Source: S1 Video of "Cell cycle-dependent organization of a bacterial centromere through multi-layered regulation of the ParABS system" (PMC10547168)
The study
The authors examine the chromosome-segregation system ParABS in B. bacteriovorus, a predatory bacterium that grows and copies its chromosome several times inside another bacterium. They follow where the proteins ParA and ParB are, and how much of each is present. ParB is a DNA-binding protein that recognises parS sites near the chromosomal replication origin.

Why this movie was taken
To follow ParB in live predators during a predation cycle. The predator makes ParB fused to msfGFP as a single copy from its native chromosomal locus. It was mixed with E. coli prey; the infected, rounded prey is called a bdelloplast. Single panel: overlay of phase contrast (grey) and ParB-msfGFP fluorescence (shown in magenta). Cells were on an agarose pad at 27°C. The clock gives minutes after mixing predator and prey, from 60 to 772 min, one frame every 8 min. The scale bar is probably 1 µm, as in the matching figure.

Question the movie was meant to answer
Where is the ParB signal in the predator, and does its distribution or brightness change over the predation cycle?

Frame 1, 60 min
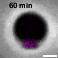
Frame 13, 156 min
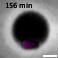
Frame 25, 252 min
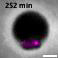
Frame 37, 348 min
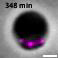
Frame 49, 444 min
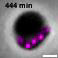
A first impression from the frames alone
ParB is present but unclustered until a focus appears abruptly at about 220 min. The frames show diffuse ParB-msfGFP from 60 to about 204 min, then a compact spot by 220 min that is strong by 236 min and persists. ParB usually marks the origin as a focus whenever parS is present, so a long stage with protein and no visible focus suggests regulated loading. Inference: compact attack-phase DNA could hide parS, ParB could be held inactive (for example by its CTP state), another factor could block parS, or ParB could be below the level needed for spreading. Fluorescence was low and falling before the focus, then rose, so a concentration threshold is a real alternative to gated access. This is one cell, and a weak focus could be hidden by blur.

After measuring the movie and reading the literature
ParB clusters only after predator growth begins
In this predatory bacterium, the protein that marks the chromosome's starting region is faint and mostly spread out early after entering prey and later gathers into a bright spot, which the paper already reports and largely explains; whether the change is sudden cannot be read from this one filmed cell.

Most bacteria with a ParABS system carry ParB as a compact spot at the chromosome origin at all times. The first reader noticed that this predator does not: ParB-msfGFP is faint and spread out after prey entry, then forms a bright spot near 220 min.

What speaks against the wording comes first. The brightest patch holds 11.7% of the signal at 92-164 min, 13.3% at 172-212 min and 13.6% at 220-292 min. Relative clustering thus begins before 220 min and has no step there. Total signal also rises as the focus appears, from a minimum at 116 min. In the second movie with labelled ParB, polar signal grows gradually and unevenly.

What survives, in 1 of 1 cell, is a bright lasting spot from 220 min: the reading at that end goes from 35 to 143 in one frame, after staying near 31-33. Background is steady and frames are not repeated. Injected spots of moderate strength would have been detected there. But the series was denoised and colour is coarsely compressed, possibly with a block edge across the cell, so the earlier patch may be a young moving focus or uneven diffuse signal. Onset earlier than 220 min is about even odds.

The source paper already holds the finding. It reports diffuse ParB in free cells and in the window after invasion, citing this movie, and prints this cell at 60 and 228 min. About 95% of 1,075 free cells have no focus. It then tests the alternatives the reader listed. Overproduced ParB remains diffuse in free cells (n=1768), so level alone fails. ParB clusters on a bare parS on a plasmid (n=1012), which argues against inactive ParB or limiting CTP; native flanking DNA abolishes this (n=755 and 1481), yet the same strains form foci in prey by 120 min. With ParA and ParB made constitutively, the one cell displayed looks diffuse to 211 min and has foci at 283 min. Conversely, with extra ParA a spot is already shown at 131 min, so the timing is not fixed.

Regulated loading is therefore supported by the paper's experiments; this movie cannot separate a gate from a threshold, having no origin or replisome marker. The blocking factor is unidentified, as the authors say. The nearest independent study I opened describes a ParB complex at the invasive pole of a newborn cell, an unresolved tension. Real in outline, already reported, low interest.

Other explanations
1. Concentration threshold alone. For: total signal roughly doubles from minimum as the focus forms. Against: overproduced ParB diffuse in attack phase (Fig 3E); constitutive-ParB bdelloplasts diffuse at 60 min (S5D,E, with plasmid extended parS) or to 211 min (S2D, 1 displayed cell, ParA also overproduced) and focused later. About 0.06 as sole cause; a contribution is likely.
2. ParB inactive, e.g. low CTP. For: loading is CTP-dependent in vitro (Fig 4). Against: foci on plasmid parS in attack-phase cells; Caulobacter ParB also fails on the native site. About 0.03.
3. Global DNA compaction hides parS. Against a purely global form: 242-330 bp of native sequence around parS on a plasmid suffices to block clustering. A local, Bdellovibrio-specific factor or topology is the authors' proposal. A local effect of compact chromatin is untested.
4. An earlier, fainter focus hidden by denoising, compression or blur. For: patch from 172 min with the same signal share as later; S3 pole signal before its clear focus; in S2B (native ParB-mCherry plus extra ParA) a spot is already shown at 131 min. Against: no right-end focus above the injected limit, and brighter overproduced ParB lacks foci in attack phase. About 0.55 that onset in this cell precedes 220 min; about 0.05 that there is no diffuse stage at all.
5. Focus requires replication. First focus follows initiation per the authors; plasmid foci in non-replicating cells argue replication is not strictly needed. No replisome marker here.

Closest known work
Nearest: PMC10547168 (source, opened). Same observation, same cell, many attack-phase cells counted, and tests of gate versus level and of CTP. Left as new: only the exact onset and shape in one cell, which denoising and compression make unreliable.
Kaljevic et al. 2021 (source reference 47; not found in the searches, not opened): per the source, ParB accumulates near oriC only after replication initiation and is diffuse in progeny at native or constitutive levels.
PMC10294633 (opened in part): mNeonGreen-ParB with DnaN-mCherry; first DnaN focus 44-46 min and second ParB focus 65-76 min after bdelloplast formation, 100 filaments per prey. It also describes a visible ParB complex at the invasive pole of a new attacking cell, which goes against complete absence of foci before growth; tag side and prey differ.
PMC11318664 (review, keyword passages opened): summarises regulation including parS accessibility.
PMC10627809 (Bdellovibrio histone) and PMC4852455 (Streptomyces ParAB): abstracts only; related context, not the same finding.

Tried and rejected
Step in relative clustering at 220 min: not found. Weak right-end focus before 220 min: none above the injected-spot limit. Dimming alone hiding the later focus: only a modest separation, 2.8-3.4 expected versus 2.24 seen. Left-sided bias of early signal (centroid 0.35-0.39 of cell length at 148-212 min, 0.52 at 220): not accepted, because of the possible block edge. S3 Video: an exact onset time is not obtainable, since the pole reading is near its background in early frames and fluctuates. Duplicates, background drift and clipping near onset: nothing found.

